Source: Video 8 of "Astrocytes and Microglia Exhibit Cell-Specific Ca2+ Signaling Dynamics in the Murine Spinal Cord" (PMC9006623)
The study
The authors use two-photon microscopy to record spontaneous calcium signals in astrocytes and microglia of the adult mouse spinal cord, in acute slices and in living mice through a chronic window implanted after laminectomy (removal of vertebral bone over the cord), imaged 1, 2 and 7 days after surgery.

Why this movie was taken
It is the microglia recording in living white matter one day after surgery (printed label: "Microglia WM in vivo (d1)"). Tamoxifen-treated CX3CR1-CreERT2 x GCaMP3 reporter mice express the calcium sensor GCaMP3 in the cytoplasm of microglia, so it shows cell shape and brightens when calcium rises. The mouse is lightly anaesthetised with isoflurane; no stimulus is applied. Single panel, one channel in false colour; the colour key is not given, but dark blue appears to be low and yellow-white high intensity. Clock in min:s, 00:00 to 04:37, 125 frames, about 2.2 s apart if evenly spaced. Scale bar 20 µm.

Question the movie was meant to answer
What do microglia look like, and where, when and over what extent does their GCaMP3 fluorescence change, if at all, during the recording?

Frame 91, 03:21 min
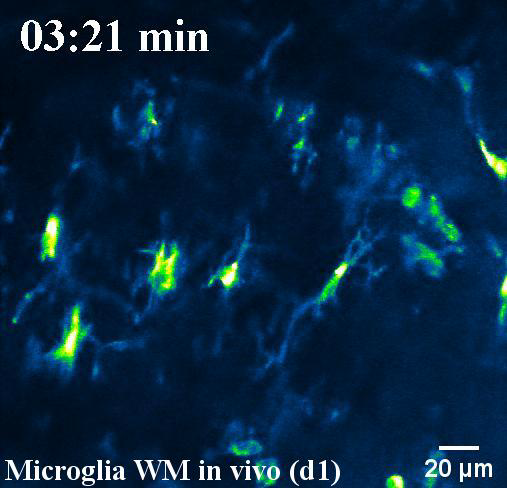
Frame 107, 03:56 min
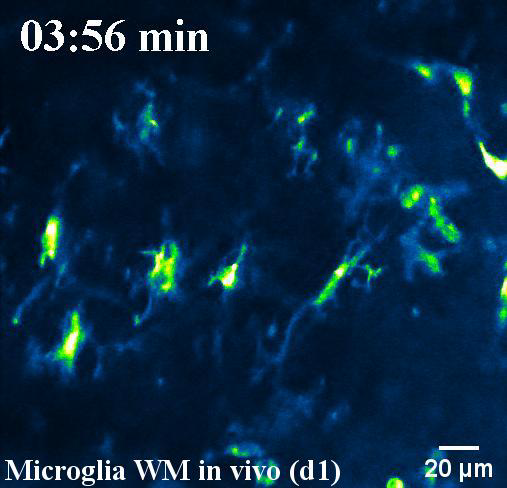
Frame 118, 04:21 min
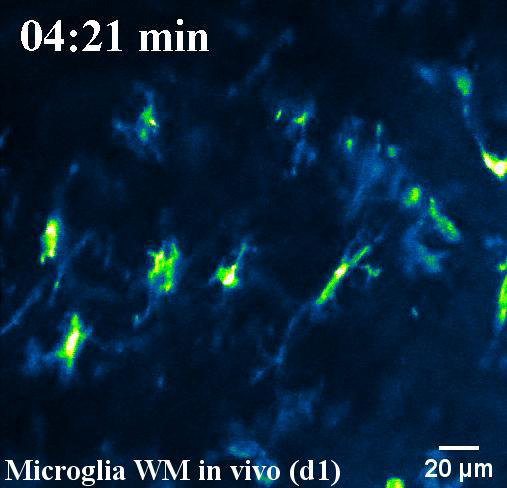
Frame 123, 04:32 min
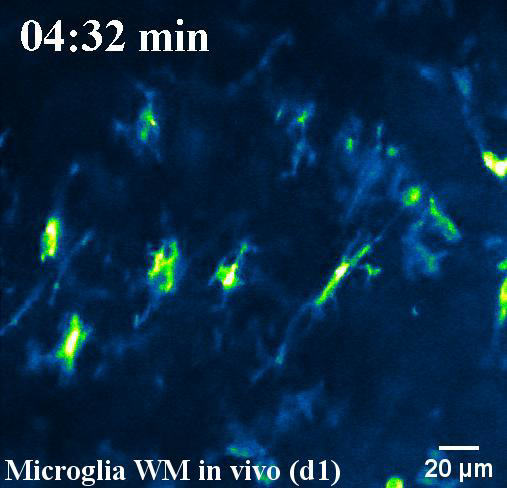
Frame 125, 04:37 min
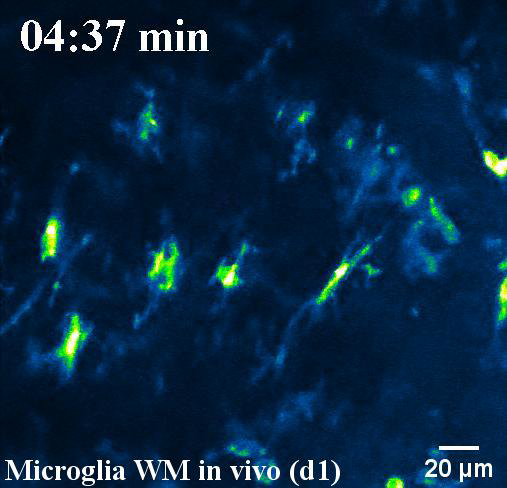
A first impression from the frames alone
Multi-site calcium transient over about 60 µm that seems to start in a process and skips the middle stretch. Seen: the process, triangular part, outlying patch and edge body brighten over about 5-10 s. The process is first by one frame or so. The triangle then fades over more than 30 s while elongated cells elsewhere stay steady. The process between triangle and edge body does not brighten clearly, and the edge body stays bright afterwards. Inference: calcium may be compartmentalised within one cell, or two touching cells may respond to the same cue. The cell lies along a straight diagonal border in the background haze, so it could be a perivascular or meningeal macrophage, which the same driver also labels. Spontaneous large events are reported as rare in microglia of healthy tissue.

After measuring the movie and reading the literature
Calcium flash at several nearby microglial spots
Once in one living mouse's spinal cord (1 of 4 microglia movies checked), a microglial branch brightened and within about eight seconds six other spots up to roughly 42 µm away brightened too; whether these belong to one cell or several was not established.

What could not be tested comes first. There is no calcium-independent label, volume, drug or cell marker, so cause, cell number and cell type are untested, and the coarser of two timing tests came out negative (p = 0.44). 

What is seen. In 1 of 4 microglia movies measured, one day after window surgery, a process in the upper right brightens at frame 104. The edge body and triangle follow about one frame later and the outlying patch by frame 106. Process and triangle about double; the triangle fades over about 40 s. The stretch between process and body stays flat. The first reader's description holds, except that the body is partly clipped and neighbouring onsets lie near the frame time.

Three more sites join: a blob on the right edge, a faint bar, and a bulb about 42 µm away that rises about 8 s after the process. The bulb was already drifting up. Of sites within 50 µm, 6 of 10 have their largest rise of the movie in frames 103-109, against 2 of 67 beyond 120 µm. A scan with shuffled times gives p of 0.005 or lower, but sites in one cell are not independent, and the same scan flags day 2 at one threshold and a depth shift on day 7. Delay tends to grow with distance (Spearman 0.77, p = 0.04, n = 7; linear p = 0.053), with the body out of order, so a travelling wave is not shown.

Artefact. The day-7 depth shift changes most of the field and persists; this event is local and mostly transient. Yet the body tip and some neighbouring tiles fall, small changes appear across the field and sharpness declines after frame 108. Lateral registration cannot decide, because the day-7 shift moved as little. A local depth change keeps 10%.

Meaning. I prefer a cue shared by nearby branches or cells (50%) over compartments in a single cell (20%) or coincidence (17%). This is inference: out-of-plane branches could join the sites.

What is known. Figure 4B of the source paper is this recording, and its magenta trace already plots the triangle region's peak at 03:59. The Discussion calls microglial signals mainly restricted to single processes. Figure 5 and the supplementary figures were not opened. The nearest paper, PMC4424843, reports grouped microglial rises in primed, injured cortex, not in untreated recordings; meningeal macrophages also fire together. What is left as new is one example in a new place, with no repeat in 0 of 3 other movies.

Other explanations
1. One cell with out-of-plane branches and compartmentalised calcium: 20%. For: process, triangle and patch line up, with a flat gap. Against: bulb and bar lie about 40 µm off with no visible link.
2. Chance overlap of one cell's transient with others (bulb especially, already drifting up and latest): 17%. For: event-level p = 0.44. Against: site-level p <= 0.005.
3. Local depth or shape change: 10%. For: falling body tip; falls in some neighbouring tiles; small paired gains and losses appear across the field by frames 107-109; sharpness drops from about 8.4 to 7.2 between frames 108 and 111; brightness varies slowly over the whole movie. Against: fast rise and decay of the main sites, steady background, field elsewhere nearly steady. Small lateral shift (at most 0.6 px right, 1.25 px left) is not evidence: the d7 depth shift also moved at most 0.45 px. That d7 event changed most of the field and persisted; this one is local and mostly transient.
4. Display clipping: 3%. Only the edge body is clipped (6% of pixels, frame 107); its amplitude is a lower bound.
Cell type (microglia or border macrophage): cannot tell.

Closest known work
Nearest: PMC4424843 (opened by passages): synchronised calcium rises in several cortical microglia in vivo, some field-wide and some confined, in LPS-primed injured mice (3 of 23 sessions) and after bicuculline (9 of 19); never in LPS-untreated spontaneous recordings; often with brain motion. Same: grouped, sometimes confined rises. Differs: cortex, primed and injured. Left as new: one example in spinal white matter, one day after laminectomy (itself an injury), no added stimulus.
PMC13171100 (opened by passages): meningeal macrophages show propagating events and events synchronous between cells over 0-300 µm with little distance-delay relation. Differs: meninges, awake.
PMC12772526 (opened by passages): microglial calcium mostly in processes, local, stopped at branch points. Same: bounded compartments. Differs: single cells, brain.
PMC7402678 (abstract opening only): spontaneous transients in a small subset of microglia.
PMC9006623 (source, opened): see above.

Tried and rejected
Whole-field brightening: left-field soma goes from 78 to 84 at most, others by a few units. Duplicate frames: none (smallest difference 2.7). Whole-field depth shift: disfavoured by the contrast with d7; a local one is not excluded. Registration shift dropped as evidence, since the d7 depth shift moves as little. Chance timing: event-level p = 0.44, site-level p <= 0.005. A travelling speed is not claimed: linear p = 0.053 and the body is out of order. The astroglia d1 movie was opened and seen as stills only. One search for ATP-sensor work found no matching microglial calcium event.

